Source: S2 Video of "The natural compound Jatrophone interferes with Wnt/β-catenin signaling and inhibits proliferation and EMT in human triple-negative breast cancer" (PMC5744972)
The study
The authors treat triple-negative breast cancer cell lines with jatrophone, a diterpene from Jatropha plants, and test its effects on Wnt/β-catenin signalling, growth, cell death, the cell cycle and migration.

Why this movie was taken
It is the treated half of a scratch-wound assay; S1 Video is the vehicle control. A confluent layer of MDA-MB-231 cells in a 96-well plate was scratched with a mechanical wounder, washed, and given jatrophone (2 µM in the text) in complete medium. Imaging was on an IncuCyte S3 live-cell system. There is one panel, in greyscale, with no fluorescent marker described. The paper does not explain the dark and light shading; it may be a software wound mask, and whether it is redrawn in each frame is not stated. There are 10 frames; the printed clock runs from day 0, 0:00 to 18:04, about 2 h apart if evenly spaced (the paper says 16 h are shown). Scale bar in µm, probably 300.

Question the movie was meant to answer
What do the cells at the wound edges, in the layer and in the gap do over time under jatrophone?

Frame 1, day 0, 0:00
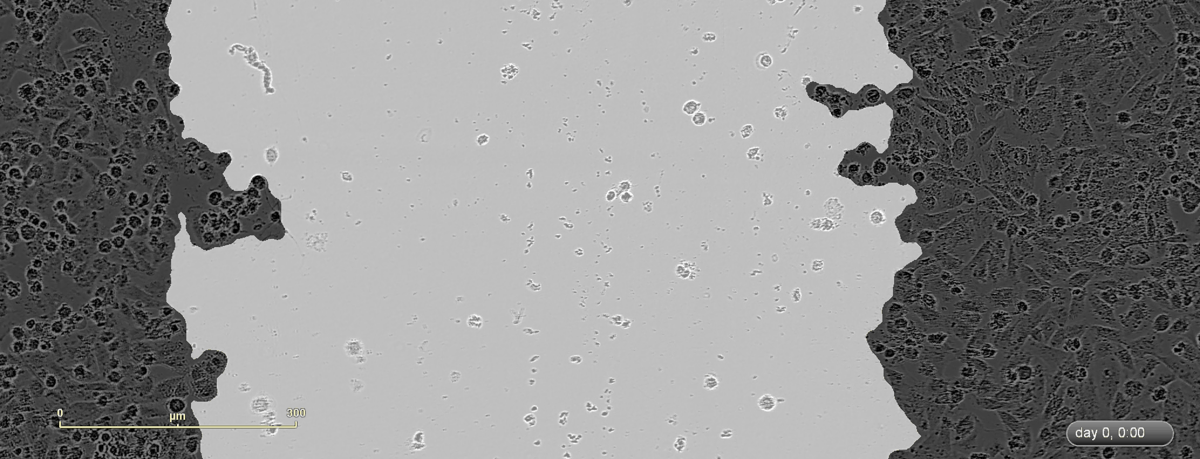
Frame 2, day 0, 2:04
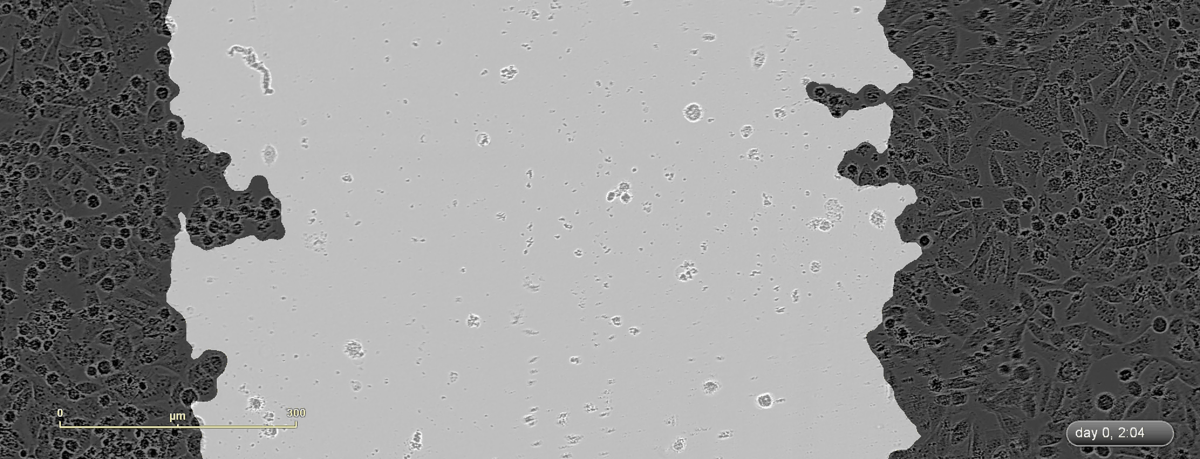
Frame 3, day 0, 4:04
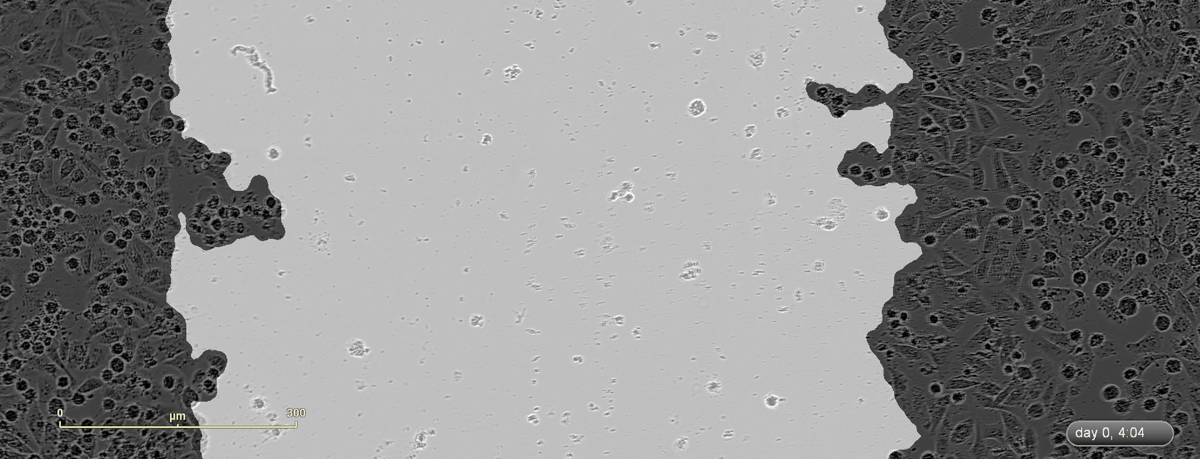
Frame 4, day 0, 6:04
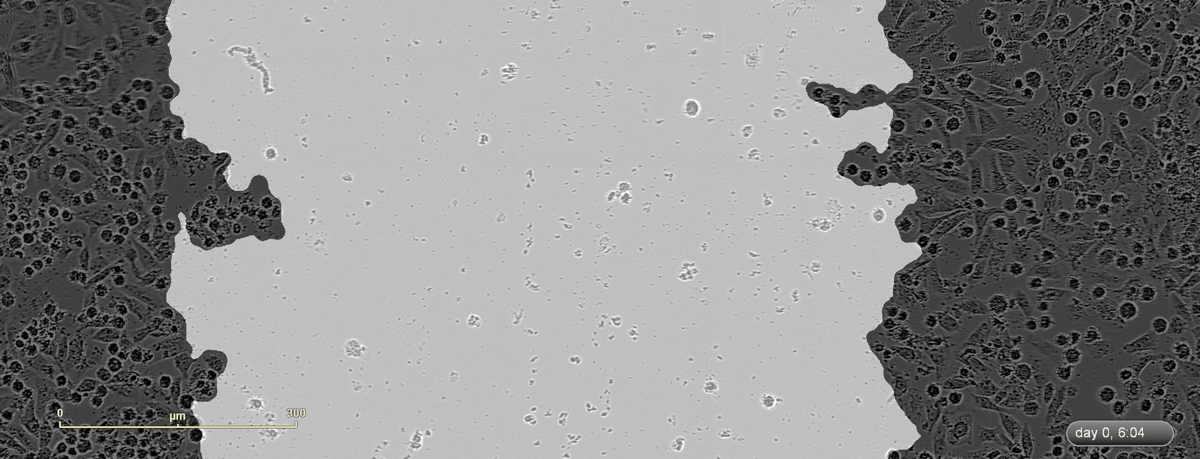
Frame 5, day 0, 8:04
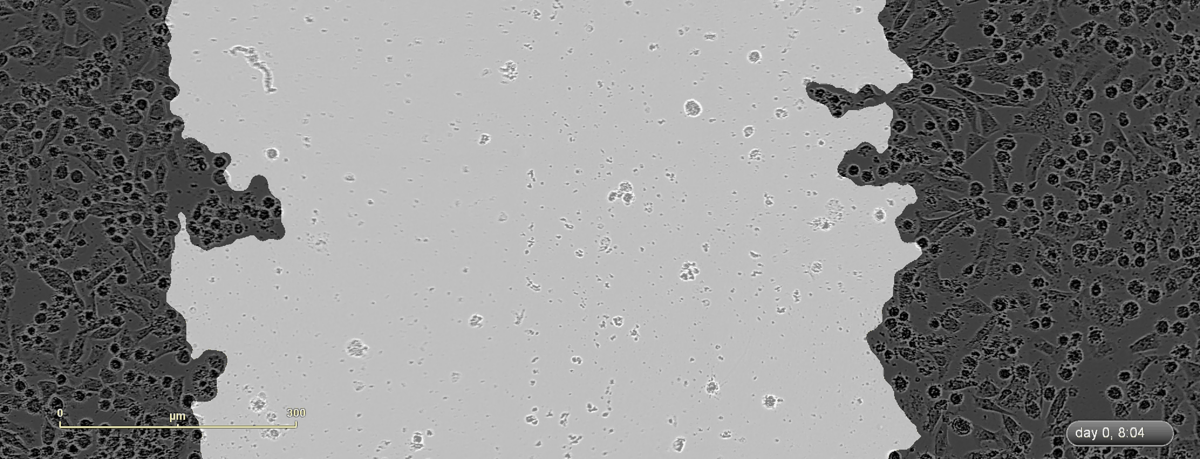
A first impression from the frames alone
Mass cell rounding starts between 2 and 4 h, perhaps too fast to need changed Wnt target-gene output. Seen: flat and spindle cells give way to compact spheres by 4:04. By my earlier counts they rose from roughly 200 to 340 per mm² and then to 490 at 6:04, while the vehicle layers stayed near 100. Established: mitosis fills a small part of the cycle, so ordinary division cannot round this many cells together. Inference: transcriptional loss of Wnt output followed by protein turnover would probably be slower, so jatrophone may act more directly on adhesions, actomyosin, microtubules or cell stress. Jatrophone has electrophilic enone groups that can react with thiols, which makes a direct protein effect plausible but untested here.

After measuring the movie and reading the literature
Jatrophone-treated cells round up within hours
In the one filmed well given jatrophone, many flat breast cancer cells became round from about 4 hours on the movie clock and mostly stayed round, unlike in the one untreated well, but the timing cannot show that the drug bypasses Wnt-controlled genes.

The tests that would decide mechanism are missing: replicate treated wells, a scan before drug, death and adhesion markers, transcription block and thiol rescue. One treated and one vehicle well are all there is.

Within that limit, the treated cells do not simply fail to crawl; they lose their spread shape. In the right layer spheres per mm² go from 358 and 310 at 0 and 2 h to 504, 628 and, by 14 h, about 900. A stricter threshold gives 177, 177, 301, 473 and later about 600-700, close to the first reader's figures. By 10 h the rise is 2.5-3.2-fold, against 0.9-1.2-fold in vehicle.

The early part is weaker than claimed. Both movies dip at 2:04, and at 4:04 the fold rise is not separable from vehicle. What supports onset by 4:04 is the absolute gain, 70 to 114 spheres, and single cells: of 28 newly marked sites, about 19 show a flat or spindle cell just before, and about 9 are unclear or could be shifted spheres. Two hours later 27 of 28 still hold a sphere, and 21 of 28 at the end. Most vehicle spheres leave their place by the next frame, except from 2 to 4 h, when 15 of 21 stayed. Persistent, accumulating spheres do not fit ordinary division; mitotic arrest of a minority is not excluded.

Other corrections: the left layer rounds too, and spread from depth to margin is not established. The mask is frozen and focus cannot explain the whole rise, though it may change single frames. The treated well began with 2.5-6 times more spheres, so prior stress or drug action before the first scan is possible.

The mechanism is inference. Half-maximum is 5-6 h, drug delay is not stated, and the paper has no early Wnt readout, so rounding cannot be called too fast for changed transcription. Indirect hints against a main Wnt cause are the much better survival with ICG-001 despite similar target loss and inhibition of MG63 cells without detectable WNT10B. On the other side, jatrophone does block a Wnt reporter. I favour early general cytotoxic or stress rounding, 0.7.

The paper neither describes nor plots the rounding, and checks h non-cytotoxic (Fig 6). The movie makes the migration reading unsafe, though rounding is not proof of death. Rounding after electrophilic cytotoxic compounds is known, and jatrophone's late toxicity is published. What remains is a new example of a known kind.

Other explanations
1) Well already stressed by scratch, wash or plating and declining without the drug: about 0.15. For: 2.5-6 times more spheres at time zero, single well. Against: level from 0 to 2 h, then rising for hours; fits the drug's 48 h toxicity. Drug action before the first scan would look the same at the start.
2) Rounding downstream of lost Wnt output: about 0.1. For: Wnt reporter, active β-catenin and targets fall (Figs 1 and 5). Against, indirectly: ICG-001 lowers the same targets but leaves about 61% alive vs 18% at 48 h (Fig 3), with elongated cells still seen in Fig 4C. These are late single time points, so it is not excluded.
3) Mitotic rounding or arrest: about 0.05. For: G2/M 22.5% vs 14.9% at 48 h. Against: treated spheres persist (27 of 28 new sites after 2 h, 25 of 28 after 6 h) and accumulate to about 900 per mm² at threshold 0.5 by 14 h, more than ordinary division gives. Arrest is not excluded for a minority.
4) Focus, mask or detector artefact as the whole explanation: below 0.03. Frozen mask, same-site changes and the vehicle control argue against. It may contribute to the frame 2 dip and the size of the 2-to-4 h jump.
5) Settling or drifting loose cells: contributes; up to about 9 of 28 new sites could be shifted spheres or unclear texture.

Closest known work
Nearest, opened by passages: PMC6614553. α,β-unsaturated electrophilic compounds in melanoma cells on an IncuCyte: proteasome-reporter-positive cells round up and typically die at 12-14 h. Same kind of response; different compounds and cells; jatrophone not found by word search.
PMC10463460 (opened by passages): jatrophone in doxorubicin-resistant MCF-7; apoptosis, autophagy, S and G2/M arrest, slowed scratch closure. Same drug and assay type; scratch images at 0, 24, 48, 72 h, no early rounding.
PMC5593615 (opened by passages): electrophilic sesquiterpene lactones in MDA-MB-231; ROS raised at 1 h, rescue by N-acetylcysteine or glutathione; 24 h vacuolation and swelling rather than rounding.
PMC5744972 (source, opened): same cells and drug, late readouts.
PMC6100543 (abstract only): parthenolide modifies JAK cysteines.
Left as new: only the early time course of persistent rounding under jatrophone in one MDA-MB-231 well, during the window the authors call non-cytotoxic.

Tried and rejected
Flat-background fraction as a retraction measure: it rises in both movies, not specific. Dark-area fraction agrees (right layer 0.011, 0.025, 0.036 at 2, 4, 6 h; vehicle 0.004-0.007). Deep-to-margin wave: not established. Fold rise relative to vehicle at 4:04: not separable. Template threshold 0.4 marked texture in spread cells and was dropped. Literature searches for jatrophone protein targets, chemoproteomics or leukaemia found nothing more direct than PMC10463460. MYC/cyclin D1 half-life search: no direct measurement.

